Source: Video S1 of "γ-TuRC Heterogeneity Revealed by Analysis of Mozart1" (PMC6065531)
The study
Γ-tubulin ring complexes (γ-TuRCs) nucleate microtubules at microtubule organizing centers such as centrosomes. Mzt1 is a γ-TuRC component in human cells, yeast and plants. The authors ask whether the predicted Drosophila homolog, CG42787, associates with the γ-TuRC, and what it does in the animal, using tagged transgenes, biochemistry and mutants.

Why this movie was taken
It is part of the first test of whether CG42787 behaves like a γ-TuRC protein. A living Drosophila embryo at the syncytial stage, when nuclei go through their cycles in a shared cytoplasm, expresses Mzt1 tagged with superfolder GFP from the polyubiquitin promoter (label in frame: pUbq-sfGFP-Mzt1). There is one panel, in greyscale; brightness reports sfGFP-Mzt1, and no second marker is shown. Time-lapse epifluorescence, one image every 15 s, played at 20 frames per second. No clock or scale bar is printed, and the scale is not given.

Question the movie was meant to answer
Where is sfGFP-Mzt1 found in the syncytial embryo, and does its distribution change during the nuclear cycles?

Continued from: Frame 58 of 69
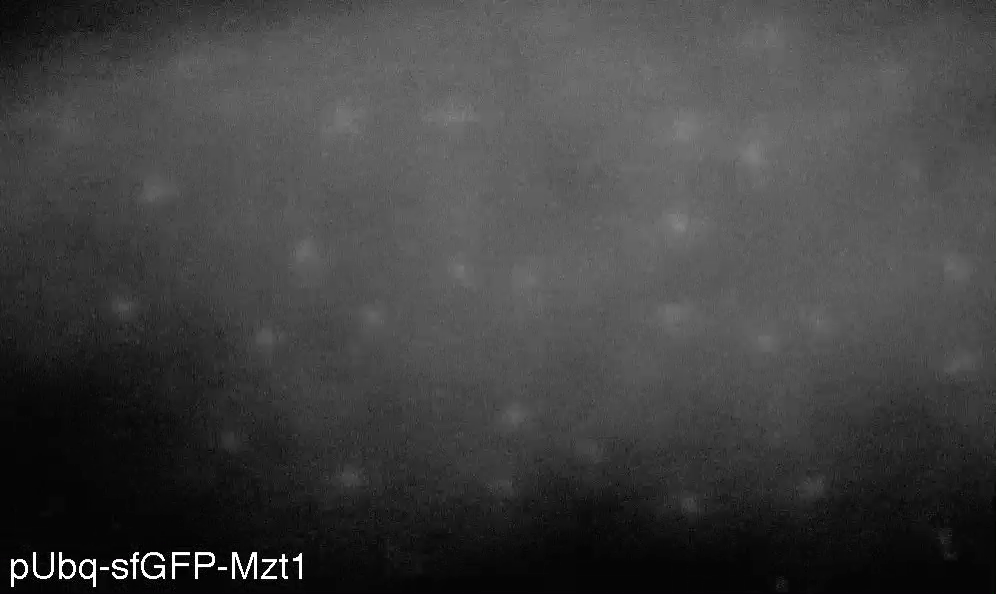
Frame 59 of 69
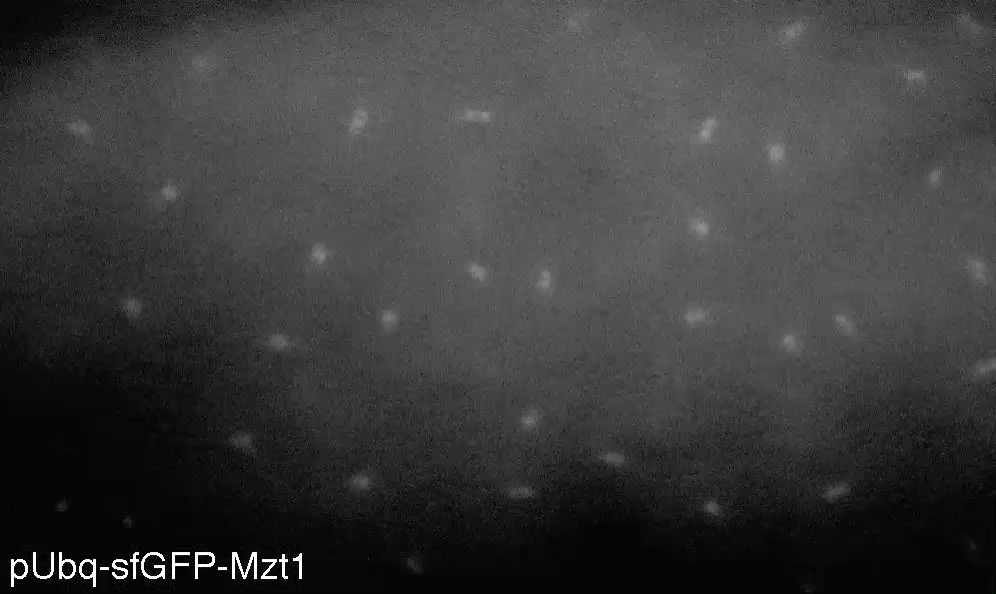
The centrosomes at the old spindle poles are probably splitting in two, giving each daughter nucleus the pair it needs for the next cycle. Many sfGFP-Mzt1 foci are now short bars. The bar near the top resolves into two adjoining spots, and a few others, including one near the right edge, look two-lobed. This favours centriole separation over simple stretching of pericentriolar material. The lobes point in different directions, so the shared drift and stretch of the cortex cannot have drawn them out. Each lobe carries signal, so both separating halves probably keep γ-TuRC material.

The old poles have largely stopped separating: most presumed pairs change by no more than about 3%, close to the continuing cortical stretch of about 2%. This supports telophase, although chromosomes are not visible.

Foci regain sharpness and brightness across the field within 15 s, confirming that their previous fading was mostly defocus. A partial release of γ-TuRC at mitotic exit is still possible.

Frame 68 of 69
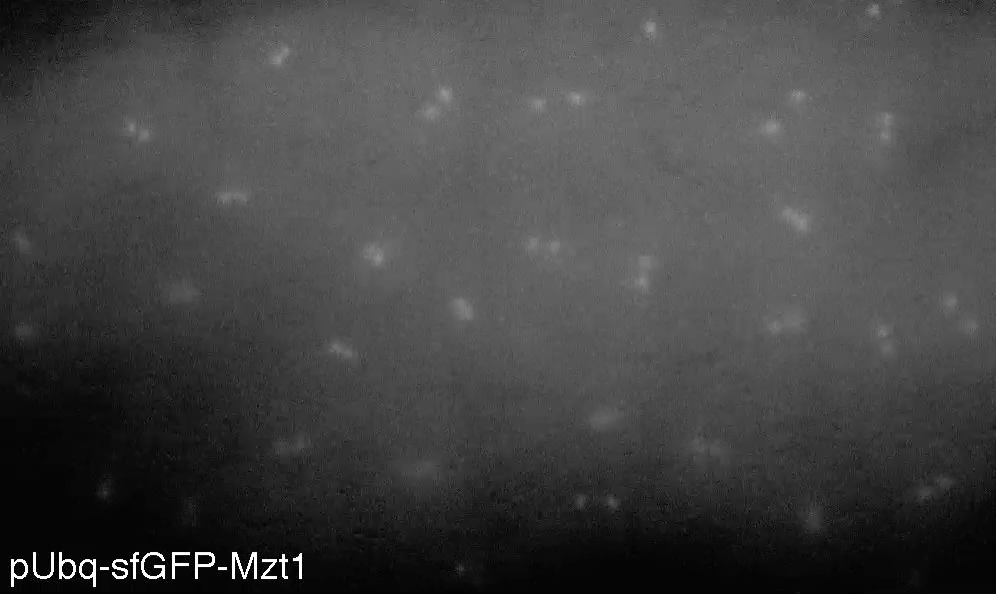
The centrosomes have now split into sister pairs, so each daughter nucleus probably enters the next interphase with two; in other work on these embryos centrioles separate at the end of mitosis and the start of S-phase (PMC8767211). Many former poles that were bars or touching lobes resolve into two sfGFP-Mzt1 foci, and the widest gaps grow about 2.5-fold or more over 2 min 15 s. The halves stay apart and move off along differently oriented axes, which leaves stretched pericentriolar material an unlikely explanation. The cortex continues to stretch, but only by several percent. Splitting is staggered: one of the first to divide, near the top, is already wide, while some central foci are only just two-lobed or still single.

This resembles the paired pattern at the start of the movie, and supports reading that earlier separation as interphase and the later widening as mitotic. sfGFP-Mzt1 marks both sisters wherever they resolve, as expected of a γ-TuRC component kept at centrosomes through the cycle. Individual halves look smaller and dimmer than the old poles, probably through sharing, some mitotic-exit release, or defocus, especially in the blurred lower foci.

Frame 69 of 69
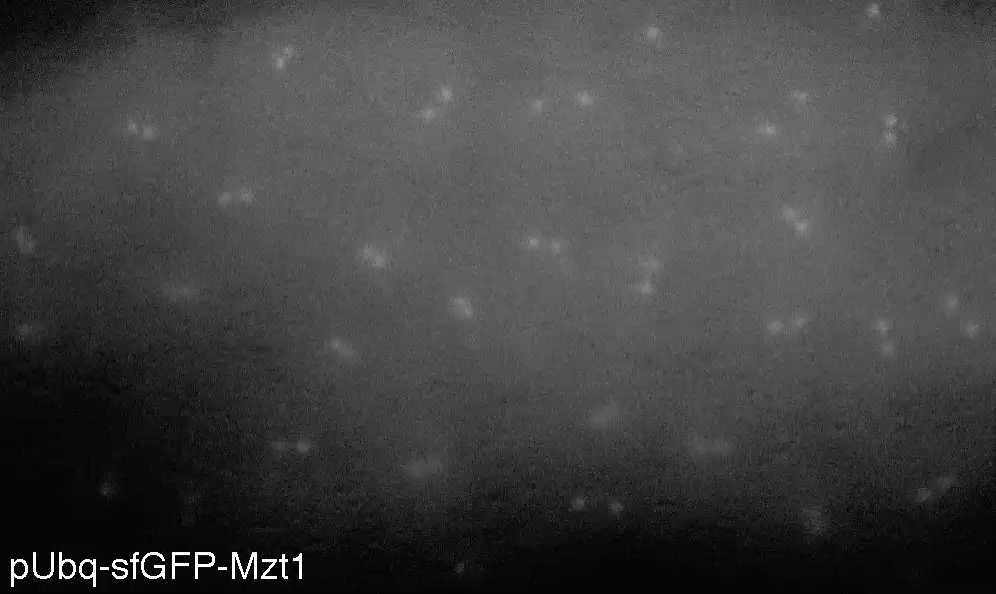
The sister centrosomes keep moving apart, probably around the new daughter nuclei as the next interphase begins. In 15 s many resolved pairs widen by about 10 to 25%, while a few, such as one near the right edge, barely change. This is similar to or slightly faster than the pace at the start of the movie, about 17 min earlier, but typical gaps are still only about half as wide. The embryo has therefore come round to a slightly earlier stage, and its full cycle is probably a little longer than 17 min. More old poles also resolve: a bar toward the left and a blurred patch on the right each become two foci, while some central poles are still only two-lobed. The cortex shifts too little and too unevenly to account for this, so forces acting on each pair, probably dynein on astral microtubules, are the likelier cause.

sfGFP-Mzt1 stays on both sisters wherever they resolve. Across the movie it behaves as expected of a γ-TuRC component at centrosomes, rising before probable mitosis and falling through it, with a weak spindle-shaped pool appearing in between. The size of the fall is uncertain because focus kept varying.

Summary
In the syncytial embryo, centrosomes separate around nuclei, form spindle poles, and are then divided between daughter nuclei in a shared cytoplasm. sfGFP-Mzt1 marks paired foci that behave like these centrosomes; chromosomes and microtubules are not labelled, so cycle stages are inferred.

From 0 to 2.5 min, paired centrosomes moved apart 1.6- to 2-fold, probably in interphase, then held position to about 6 min, probably opposite each other across the nucleus. Separation resumed by about 7 min as a faint haze began to appear between sister poles. It quickened from about 8.5 to 10 min, probably as prometaphase spindles lengthened, and slowed to about 1% per 15 s by 10.5 to 12 min, probably metaphase. A second, abrupt elongation from about 12.5 to 13.75 min fits anaphase. Many poles were bars from about 13 min, and by 16.75–17 min many had resolved into two foci that moved apart. The embryo therefore passed through nearly one nuclear cycle. Near-synchronous behaviour fits control through the common cytoplasm, while the cortex also drifted, compressed and later stretched.

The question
The movie answers largely. sfGFP-Mzt1 concentrates in foci that pair, separate, hold, widen and split as centrosomes do (frames 1, 21, 40, 59 and 69), above a diffuse haze, as expected of a γ-TuRC component. Centrosome identity is inferred and γ-TuRC binding is not tested.

Its distribution does change. Focus signal rises about 40% by frame 19 against a steady haze, peaks around frames 25–37, and falls by roughly 40% between the sharp frames 37 and 59. Other γ-TuRC proteins rise in S-phase and decline around mitotic entry (PMC10898259). The rise is fairly secure; the fall is approximate, because focus varied (frames 21, 58). The haze steps at frames 22 and 53 are recording or display offsets. A weak spindle-shaped haze also lies between sister poles from about frame 34, stronger toward the poles until frame 52 and central from frame 53, and is absent between unrelated poles. It may be spindle-bound γ-TuRC or soluble Mzt1.

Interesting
1. Poles elongate across their own spindle axis before resolving, while splitting is staggered. Centriole separation may begin in anaphase, with local variation in timing. I am confident of the splitting and its orientation, moderately of its stage. Imaging sfGFP-Mzt1 with labelled centrioles and histone in confocal stacks would test this.

2. The cortex shortens by about 8% along its long axis during frames 31–40, then stretches by roughly 14% during frames 53–58, as the spindles elongate. Cycle-linked actomyosin contraction and relaxation could cause this, but mounting or focal drift could contribute. The movement is fairly certain, its cause uncertain. Myosin imaging, with and without Rho-kinase inhibition, would help.

3. The cycle takes a little over 17 min, but the span from the first spindle haze to the end of elongation is only about 6.5 min, close to the roughly 350 s from envelope breakdown to telophase reported for cycle 12 (PMC3080273). The extra time may therefore lie in interphase, as in later cycles with a longer S-phase, rather than in generally slow division. Confidence is low because scale, temperature and cycle number are missing. Temperature-controlled imaging with labelled histone, counted nuclei and embryos lacking the transgene would decide.

